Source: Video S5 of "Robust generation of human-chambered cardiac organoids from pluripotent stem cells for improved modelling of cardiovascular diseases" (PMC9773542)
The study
The authors grow three-dimensional cardiac organoids from human embryonic stem cells (H7 line) and test whether they can be used to model heart disease. Endothelin-1 (EDN1), used as an inducer of cardiac hypertrophy, is added from day 28 of culture at 50 or 100 ng/ml, and organoids are followed for three weeks.

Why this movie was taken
It is one of three matching fluorescence recordings (untreated control, 50 ng/ml and 100 ng/ml EDN1) at week 3 of treatment. This one is the 50 ng/ml condition. The organoids come from H7 cells carrying the calcium reporter GCaMP6s (green, brighter when intracellular calcium rises). Single panel, widefield fluorescence microscope with sCMOS camera. Two separate green rounded bodies are in view, although the caption says "organoid" in the singular. The methods give 1 min recordings; the frame interval and playback speed of this file are not stated. No clock or scale bar is visible in the frames supplied.

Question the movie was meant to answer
Does the calcium signal in organoids treated with 50 ng/ml EDN1 change over time, and if so where, how often and with what time course?

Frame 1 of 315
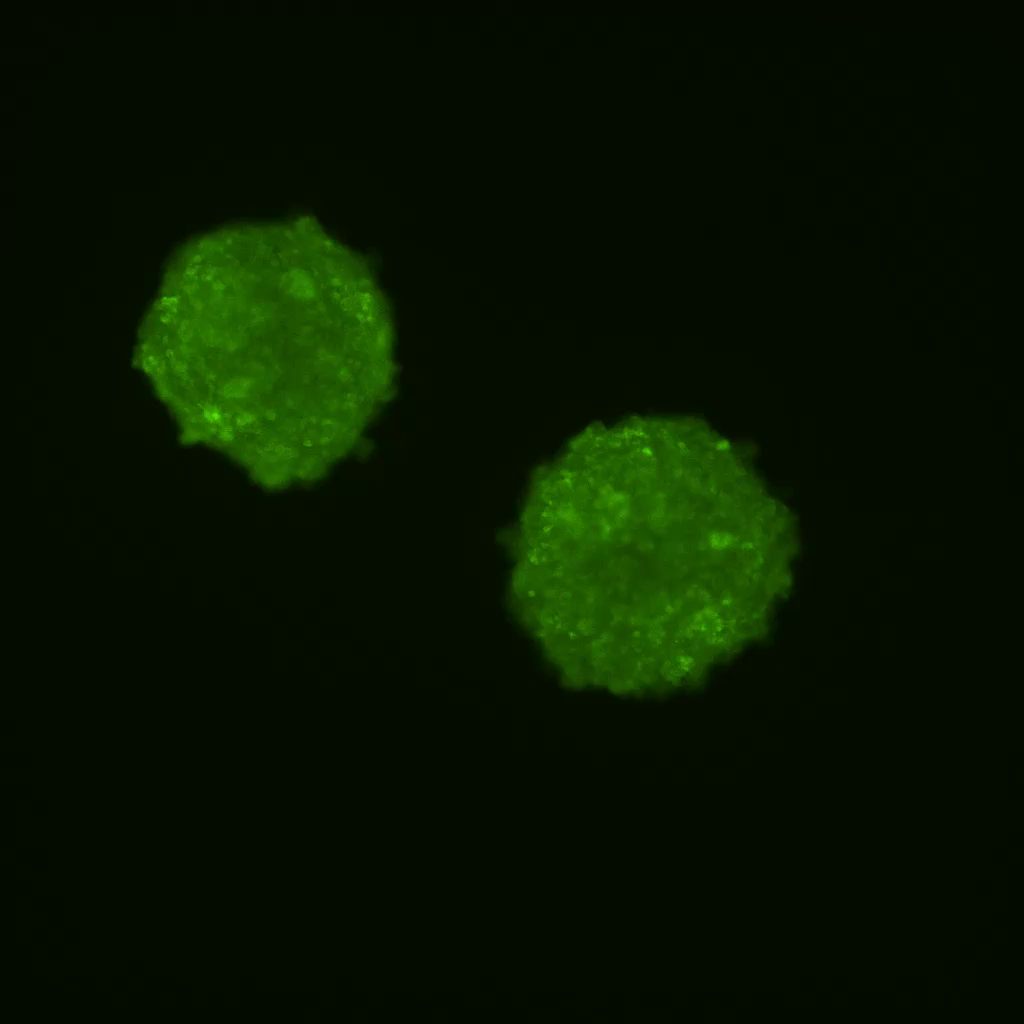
Each rounded body is probably a separate cardiac organoid, a ball of stem-cell-derived heart tissue. In beating cardiomyocytes generally, an action potential opens L-type calcium channels. The entering calcium triggers release from the sarcoplasmic reticulum through ryanodine receptors, the myofilaments contract, and SERCA and the sodium-calcium exchanger then clear the calcium. Gap junctions pass the excitation from cell to cell, so a coupled organoid should brighten almost as one. GCaMP6s reports each rise, but its slow decay stretches the apparent recovery. In other cardiomyocyte work, EDN1 acts through Gq-coupled receptors, raising IP3 and activating PKC, and so drives hypertrophic growth and alters calcium handling. The recording asks how these tissues cycle calcium after three weeks at 50 ng/ml.

At this moment both organoids give a moderate reporter signal throughout, with brighter cells or small clusters scattered mostly toward their rims. These spots could be cells with higher calcium, more reporter, or dying cells holding calcium. The somewhat dimmer middles might reflect a chamber, but widefield blur through thick tissue prevents that conclusion. The two bodies do not touch, so they have no visible tissue bridge for conducting excitation and may pace independently. One frame cannot tell rest from a transient; later frames must set the baseline.

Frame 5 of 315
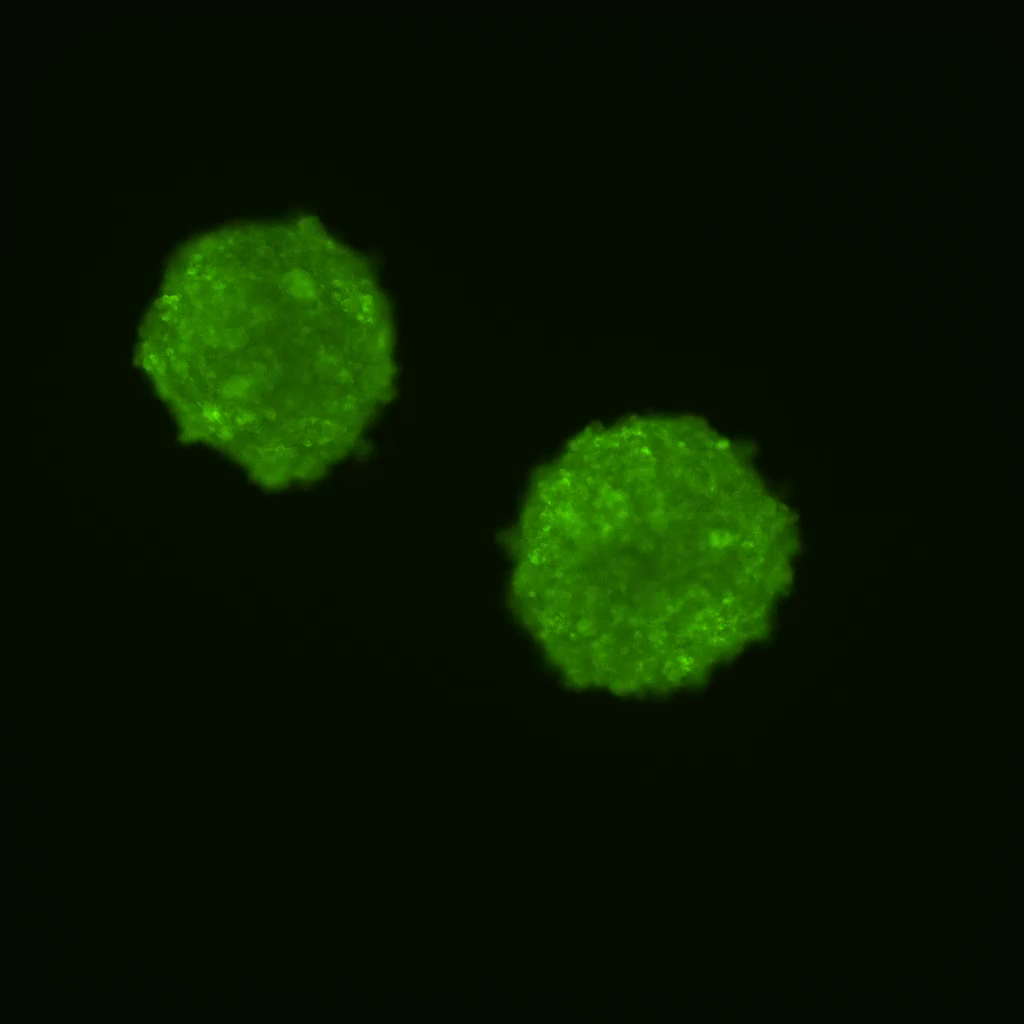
Both organoids are entering a calcium transient, the larger one first. At the start they are still finishing recovery from an earlier beat: GCaMP6s signal in the smaller organoid keeps falling through frame 3, while the larger is already near its low. The larger then brightens from frame 4, and by frame 5 it has made more than half of its rise and the smaller about a third. The first frame therefore shows the tail of a previous transient, not a settled rest. The lag of about one frame argues against a lamp flicker, which would lift both bodies together, and fits separate pacemakers firing close together by chance, though one beat cannot exclude some shared influence.

Within each organoid the rise spans the tissue almost at once, with no resolvable wavefront at this sampling, as expected if gap junctions spread the action potential quickly and each cell then releases its own sarcoplasmic calcium. The scattered bright cells were already bright before the beat and brighten along with the tissue around them, so they need not be initiation sites. Neither outline clearly shortens, so contraction cannot yet be judged. The peak may still be ahead.

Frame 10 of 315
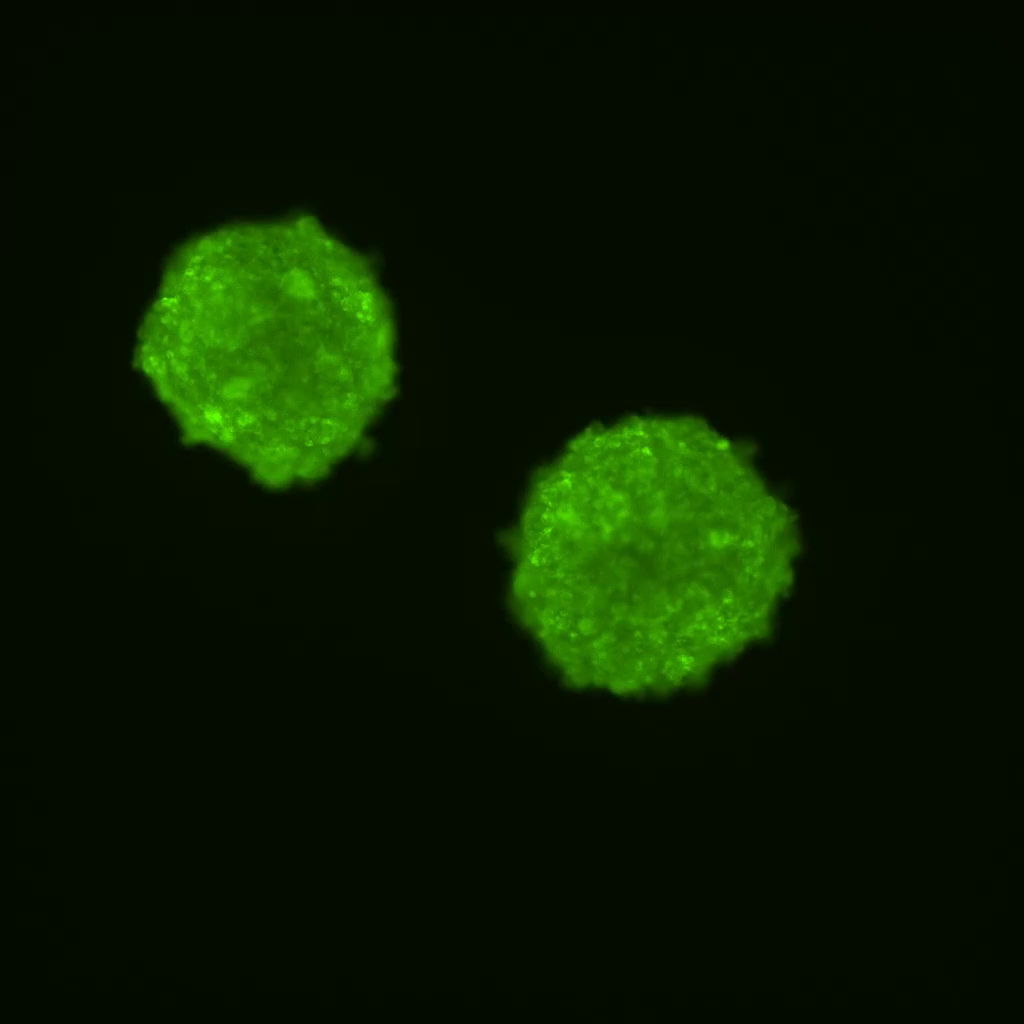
Calcium has reached its peak in both organoids, the larger just before the smaller. GCaMP6s signal in the larger organoid keeps climbing after frame 5, slows, peaks at frame 9 and is just turning down at frame 10. The smaller organoid rises steeply to about frame 8, then flattens and tops out at frame 10. Its peak about one frame later matches its later start and strengthens the case that the two tissues time their transients separately.

The flattening probably marks the point where sarcoplasmic release and calcium entry are balanced by SERCA and sodium-calcium exchange, although slow GCaMP6s kinetics would also broaden the peak. If the 315 frames span the stated minute, the rise of six to seven frames takes a little over a second, which is slow for a cardiac upstroke. Slow reporter kinetics, cells firing out of step or altered calcium release could each contribute, and an EDN1 effect cannot be inferred without the control.

The rise still spans the whole tissue, with no interior patch staying behind, and the outlines barely move, so strong shortening is not evident. Recovery is only beginning in the larger organoid.

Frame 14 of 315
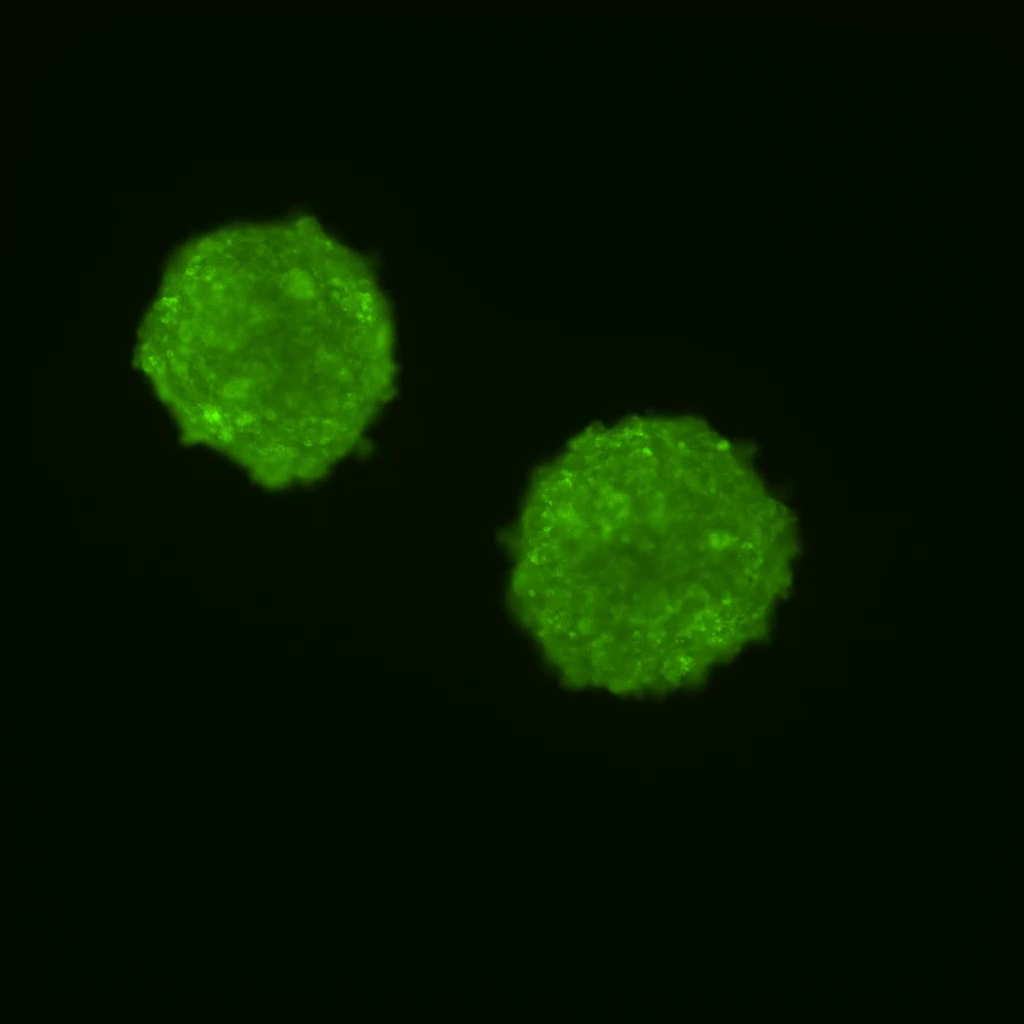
Both organoids are now clearing calcium, and the larger one, which fired first, leads the recovery. Its GCaMP6s signal falls steadily through most of the interval and is clearly dimmer by frame 14. The smaller organoid holds near its peak slightly longer, then dims less, so the offset seen on the rise carries into the decline. A rise then fall with this lag is hard to explain by bleaching or drifting illumination.

The fall spans each tissue without a visible recovery front, as expected if each cell clears its own calcium. SERCA probably returns most of it to the sarcoplasmic reticulum while the sodium-calcium exchanger exports the rest, but slow calcium release from GCaMP6s makes true clearance look slower. The brightest clusters still stand out as the surrounding tissue dims, fitting higher reporter content or persistently raised calcium. The outlines barely change, so relaxation cannot be read from shape.

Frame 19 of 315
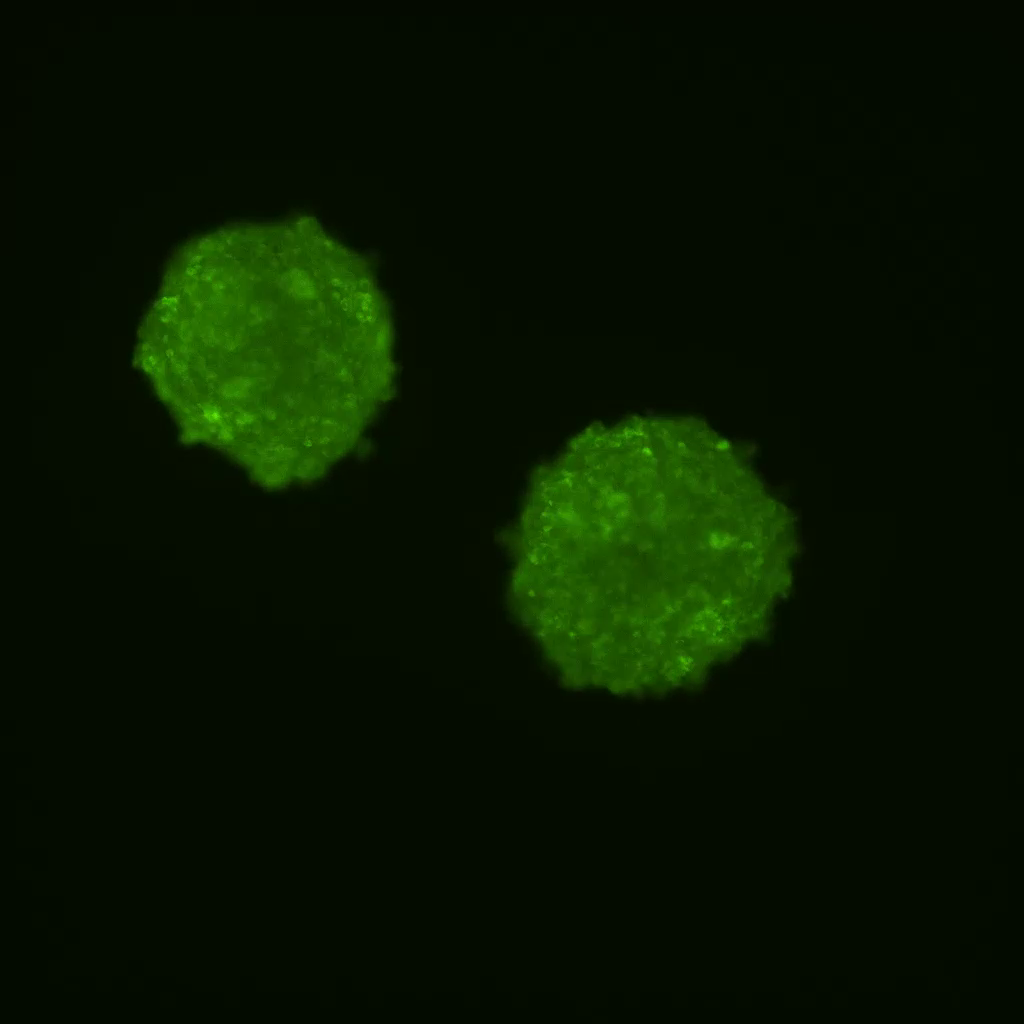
Both organoids keep clearing calcium, and the smaller one, which peaked later, is now in its main recovery. Its GCaMP6s signal falls in small steps across the whole tissue and loses more than it did in the previous interval. The larger organoid, already well into recovery, also keeps dimming. This is consistent with similar clearance in each tissue, offset by its own start time.

The smooth decline, with no rebound or patch firing again, gives no sign of a premature second release. SERCA and sodium-calcium exchange probably continue to lower calcium, with GCaMP6s lagging behind them. Neither organoid has started another transient since the rise around frame 4, so the beat interval exceeds about 15 frames, or roughly 3 s if the file spans a minute. That would be slow pacing, but it cannot be assigned to EDN1 without the control. Rim clusters dim too yet remain brighter than their surroundings, which favours cells with more reporter that still follow the beat, although overlying tissue glow could contribute.

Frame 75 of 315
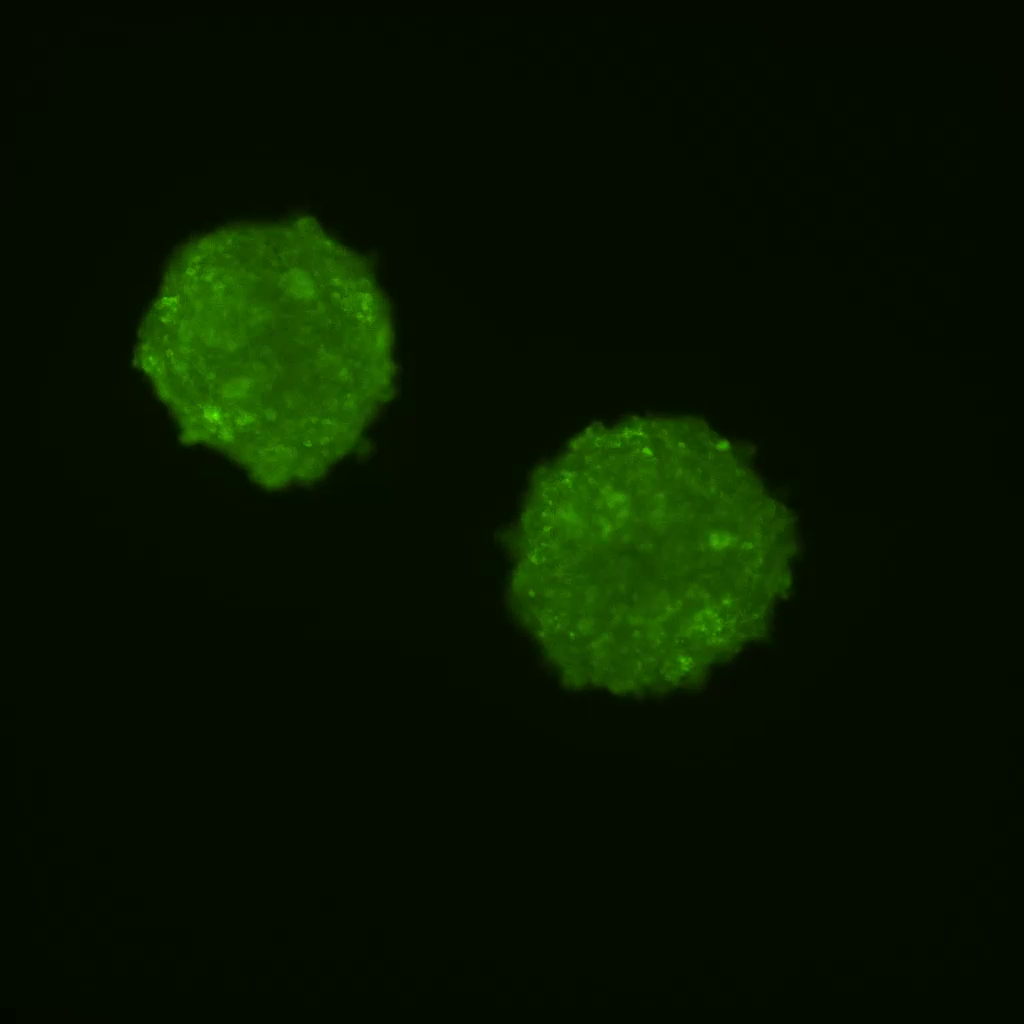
Both organoids keep beating, the larger always first, but by a lag that varies from beat to beat. After the opening beat they fire twice before the latest one, and from the first beat on, the smaller follows by about 1, 2, 1 and then 2.6 frames. In the latest transient GCaMP6s signal in the larger organoid climbs from about frame 58, while the smaller stays low through frame 59 and rises around frame 61. By frame 68 the larger is already clearing calcium while its neighbour remains bright. The lag alternates more than it grows, mainly because the larger organoid's intervals are uneven (about 17 to 19.5 frames), while the smaller keeps 18.5 to 19. That fits two pacemakers with their own timing, though their closeness leaves some shared influence possible.

The mean interval of 18 to 19 frames is roughly 3.5 s per beat (17 per minute) if the file spans a minute. Each rise takes six to seven frames and recovery about twice as long, partly from slow GCaMP6s decay. By frame 75 the larger organoid is near its earlier low and the smaller is still finishing its recovery; their preceding lows matched earlier ones, so there is no clear sign of calcium build-up or bleaching. The same clusters stay brightest, fitting fixed reporter differences.

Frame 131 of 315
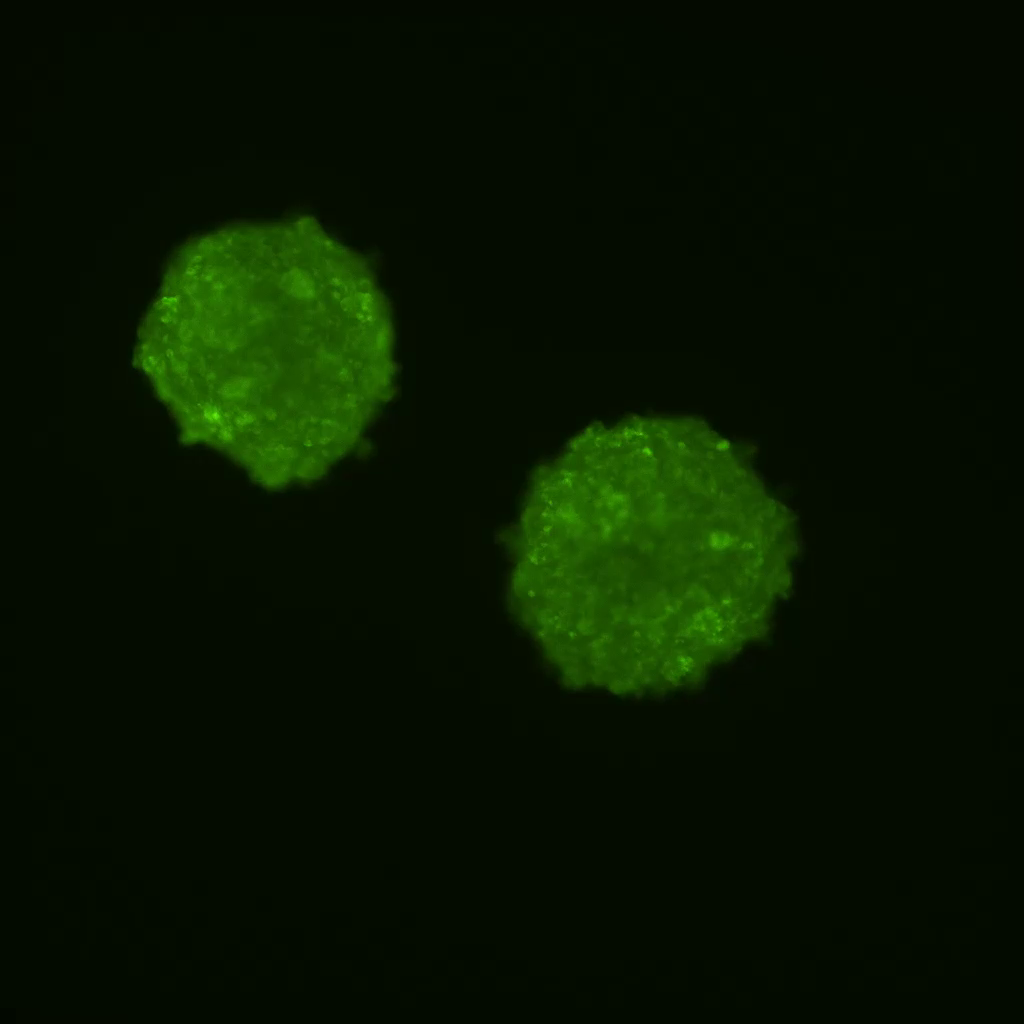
Both organoids keep nearly the same calcium rhythm, but the smaller has almost caught up with the larger. They fire near frames 78 and 80, then 97 and 99, then 116.5 and 117.5, so the lag shrinks from about 2.3 frames to 1. In the last of these, GCaMP6s signal in the larger organoid is past half of its rise at frame 117 while the smaller has made about a third, and by frame 124 the larger is clearing calcium slightly ahead. The larger organoid ran at 19 to 19.5 frames per beat here, a little slower than its neighbour's 18.5 to 19, probably through slightly slower pacemaker depolarization.

The two pacemakers therefore have nearly equal intervals, with beat-to-beat variation that can shift the lag either way. Chance matching is possible, but so is shared influence: in other work, non-touching cardiac spheroids synchronized when pressed by a common movable surface (PMC8313529). No such link is visible here, so independence is unproven.

By frame 131 both have returned to nearly the frame 75 level with the same bright clusters, so clearance probably keeps pace with each beat's calcium load. No separately firing patch is evident. Without the control, none of this can be attributed to EDN1.

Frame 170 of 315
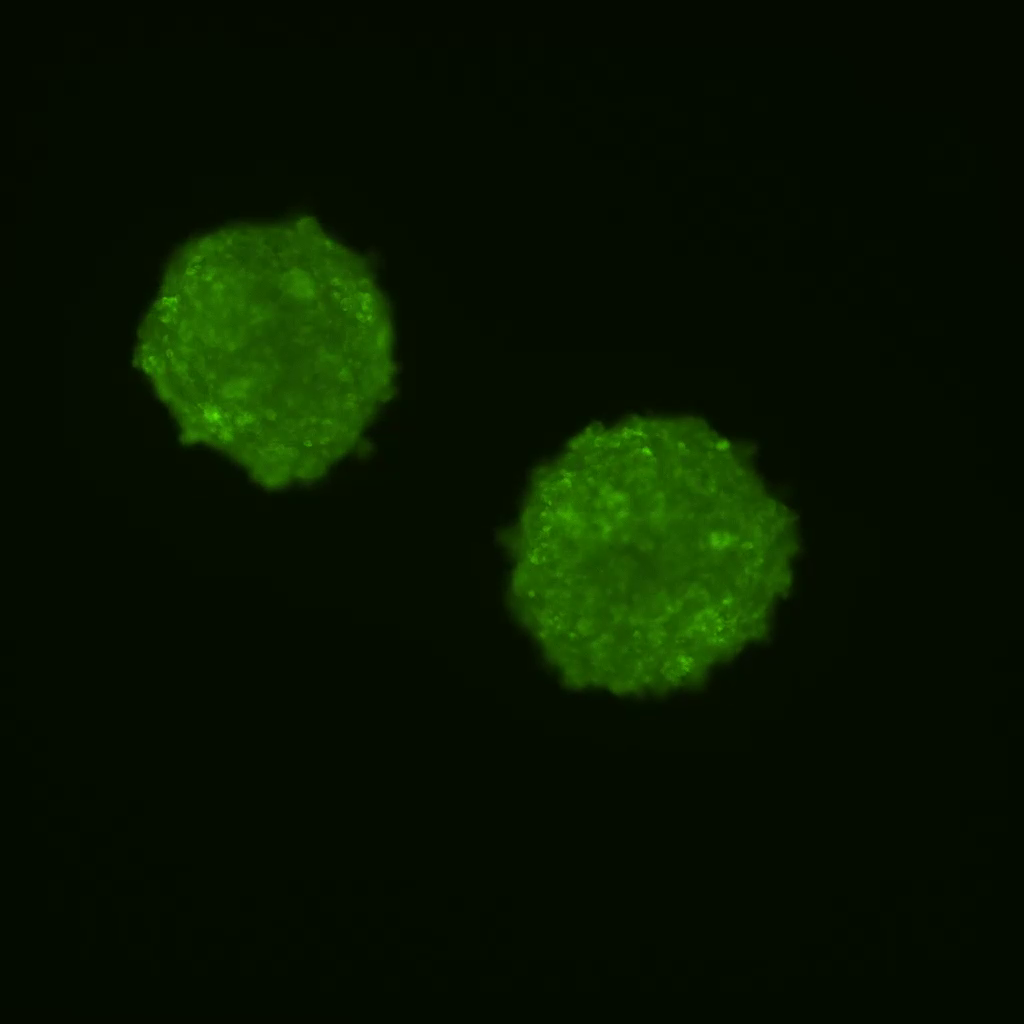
Both organoids complete two more beats, and the larger pulls ahead again. It fires near frames 134.5 and 152.5 with its neighbour following near 136.5 and 155, so the lag reopens from about 1 frame to 2 and then almost 3. The larger organoid now runs at about 18 frames per beat, against 18.5 to 19 in the smaller. At frame 170 the larger has just begun a new rise, while the smaller is near the end of its recovery.

The lag has so far widened, narrowed and widened within about one to three frames. That fits two nearly matched pacemakers with beat-to-beat variation better than tight coupling, which should hold the lag steady, but weak interaction remains possible.

Neither tissue settles into a flat diastolic rest: GCaMP6s signal in the larger organoid is still falling through frames 165 to 168, bottoms at 169 and rises at once. The next beat therefore starts while the reporter is still decaying, so the lows may overstate true diastolic calcium. The lows match earlier ones, again giving no sign of calcium accumulating.

